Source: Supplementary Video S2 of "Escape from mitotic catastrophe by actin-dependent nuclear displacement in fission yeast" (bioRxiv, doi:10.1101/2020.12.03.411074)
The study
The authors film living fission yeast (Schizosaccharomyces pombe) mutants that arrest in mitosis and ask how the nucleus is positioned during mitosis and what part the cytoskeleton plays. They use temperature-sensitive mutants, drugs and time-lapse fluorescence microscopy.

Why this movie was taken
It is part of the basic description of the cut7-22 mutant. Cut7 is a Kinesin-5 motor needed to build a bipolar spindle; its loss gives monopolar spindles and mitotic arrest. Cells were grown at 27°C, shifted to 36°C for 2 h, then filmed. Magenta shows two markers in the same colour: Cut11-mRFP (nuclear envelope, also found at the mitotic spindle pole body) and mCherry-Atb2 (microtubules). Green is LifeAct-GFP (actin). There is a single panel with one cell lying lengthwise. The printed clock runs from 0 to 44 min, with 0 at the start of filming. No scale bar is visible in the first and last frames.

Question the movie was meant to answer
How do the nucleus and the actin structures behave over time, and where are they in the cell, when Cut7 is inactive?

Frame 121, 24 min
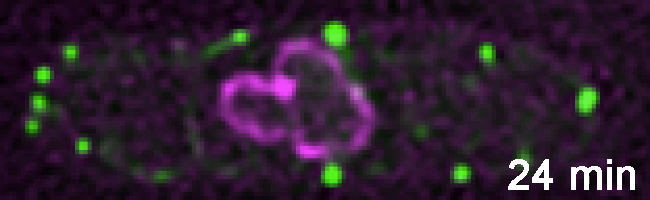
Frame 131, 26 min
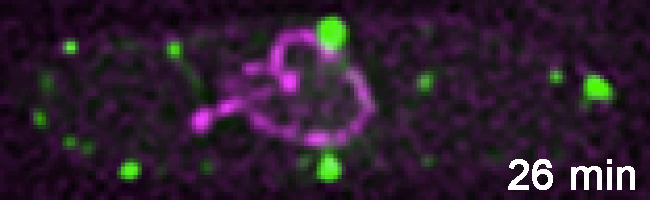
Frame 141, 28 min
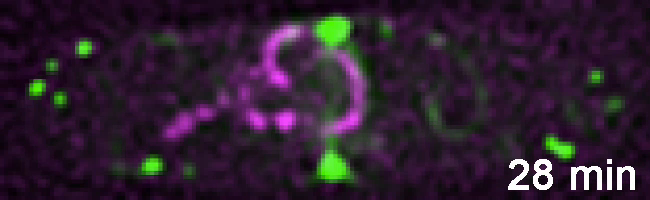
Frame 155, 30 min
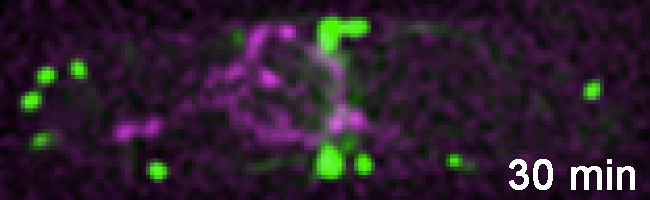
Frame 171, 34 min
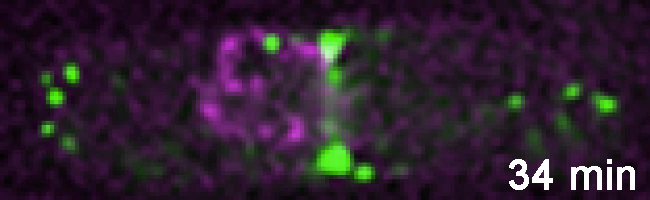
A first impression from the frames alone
The rod at the end of the nuclear tether moves on tipward with little change in length after its link has almost vanished. Frames: a bar reaches the corner of the smaller lobe at 25 min, and a knob on a stalk forms at 26 min. By 28-30 min a short rod or bead pair moves toward the tip while its link fades to faint beads. From 28 to 30 min it advances at least as fast as before, yet stays short and does not become a continuous line back to the pole body. Simple elongation of one microtubule bundle predicts a continuous bundle. Inference: this could be a Cut11-rich membrane cap, a detached microtubule fragment, or an escaped pole. Loss of the stalk from focus is the plain alternative. It coincides with the largest rearward-to-forward nuclear shift.

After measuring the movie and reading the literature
Rod pulls away from nucleus in arrested yeast
In a fission yeast cell that cannot build a two-ended spindle, a short bright rod pushes out of the nucleus and moves about 2 micrometres towards the cell end while its link to the nucleus thins to a faint but measurable trail; only 1 of 5 other movies (one cell each) shows the same moving rod, and the likeliest but untested cause is a known one, microtubules drawing out a tube of nuclear membrane.

The decisive tests cannot be run on this movie: envelope and tubulin share one colour, there is one image per minute, and no z-stack. What follows is therefore about movement and continuity, not composition or cause.

A Cut7-deficient nucleus cannot split its spindle pole. In this cell, at 25 minutes, a bar runs from the pole into the lobe corner facing the cell tip; a minute later a knob stands on a stalk outside the nucleus. Its front advances 10, 15, 26 and 24 pixels per minute, about two micrometres in all, and from 28 to 30 minutes its length stays at 53, 51 and 49 pixels while the gap behind opens from 1 to 44 pixels. The described motion is right, over three images.

The implied break is not shown. The gap is brighter than all of 300 random cytoplasmic bands at 29, 30 and 31 minutes, and the ridge lies only in the link direction; both tests are negative at 33 minutes. Two results favour a focus effect: envelope brightness and sharpness drop exactly as the gap opens, and the link is interrupted at 27 minutes but continuous at 28. The pole spot stays behind and dims, against an escaped pole. The nuclear jump at 27-29 minutes has a near equal at 40-41, so that coincidence is weak.

Of five other movies, four show some protrusion and three a piece that separates, but only S4 shows the same constant-length moving rod. In S3 the piece hardly advances, S9 is judged by eye, and S10 has a bulb followed by fibres. LatA-treated S5 has none, but its pole never fades, so it is not a fair negative.

The best reading, inferred at about 0.6, is a tube of nuclear envelope pushed out by microtubules, its stalk dimming as the spindle is dismantled. The nearest paper opened, PMC1993828, describes such tethers at bundle ends lacking a pole body; what is left as new is the Kinesin-5-deficient setting and the rod with a fading stalk. Severing of the distal piece remains possible, at about 0.15.

The source prints the protrusion unmarked in Figs 1C and 1D; Fig. 2D shows late fibres in split colours but no rod. Text searches found no discussion. Figs 3, 4, S1 and S2 were not opened because calls ran out. I rate this a real but mostly ordinary event, a new case of a known kind.

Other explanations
1. Stalk out of focus while the rod stays in focus. For: envelope signal, total and sharpness all drop at 28-29 min when the gap opens; link interrupted then restored at 27-28 min; faint link persists. Against: separation also in 3 of 5 other movies. Compatible with the best explanation; about 0.35-0.4 as the main cause of the visible gap.
2. True severing of the distal piece. For: S4 rod breaks into beads; S9 piece separates after 22.5 min. Against: link above background at 29-31 min in this movie. About 0.15.
3. Free microtubule fragment without membrane. For: constant length 28-30 min; thin fibres in S10. Against: begins as a knob on an envelope stalk. About 0.1.
4. Escaped pole body. For: pole signal almost halves 25-30 min. Against: pole spot remains; envelope dims too; rod is elongated. About 0.05.
5. Noise or repeated frames: excluded.
(2-4 compete with the best explanation; 1 can act together with it.)

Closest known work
Nearest: PMC1993828 (opened, passages): single narrow envelope tethers where intranuclear microtubule bundles elongate at ends lacking a pole body (interphase ned1 overexpression; mitotic cut11-2, msd1-null, mia1 overexpression, laser cutting). Same: tether at a bundle end without a pole. Left as new: only the setting (Kinesin-5 loss, one-ended spindle) and the short rod with a fading stalk, seen here and in S4.
PMC7814194 (opened, passages): published version of the source; cites Toya 2007, Yukawa 2015, Syrovatkina & Tran 2015 for protruding microtubules that push the nucleus when Kinesin-14-pathway anchoring fails. Those primary papers were not opened.
PMC2953530 (opened, passages): MBC-treated cells, including cut7-446, ruffle and pinch the envelope into two masses; no rod in the passages read.
PMC5442317, PMC6517423, PMC4813296: abstracts only. A search for local envelope disassembly in fission yeast gave no directly matching open paper.

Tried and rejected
A first threshold used a background box containing clock text (SD about 31) and gave falsely short pieces; replaced in a check (SD about 10). Complete break: not supported by gap and angular tests, negative at 33 min. The random bands come from open cytoplasm and do not model haze near the nucleus; the angular scan was run for that reason. Escaped pole: mostly rejected by the persisting spot. Coincidence with the nuclear jump: weak. S9 component lengths run into the clock text and were not used; S9 and S10 are judged by eye.

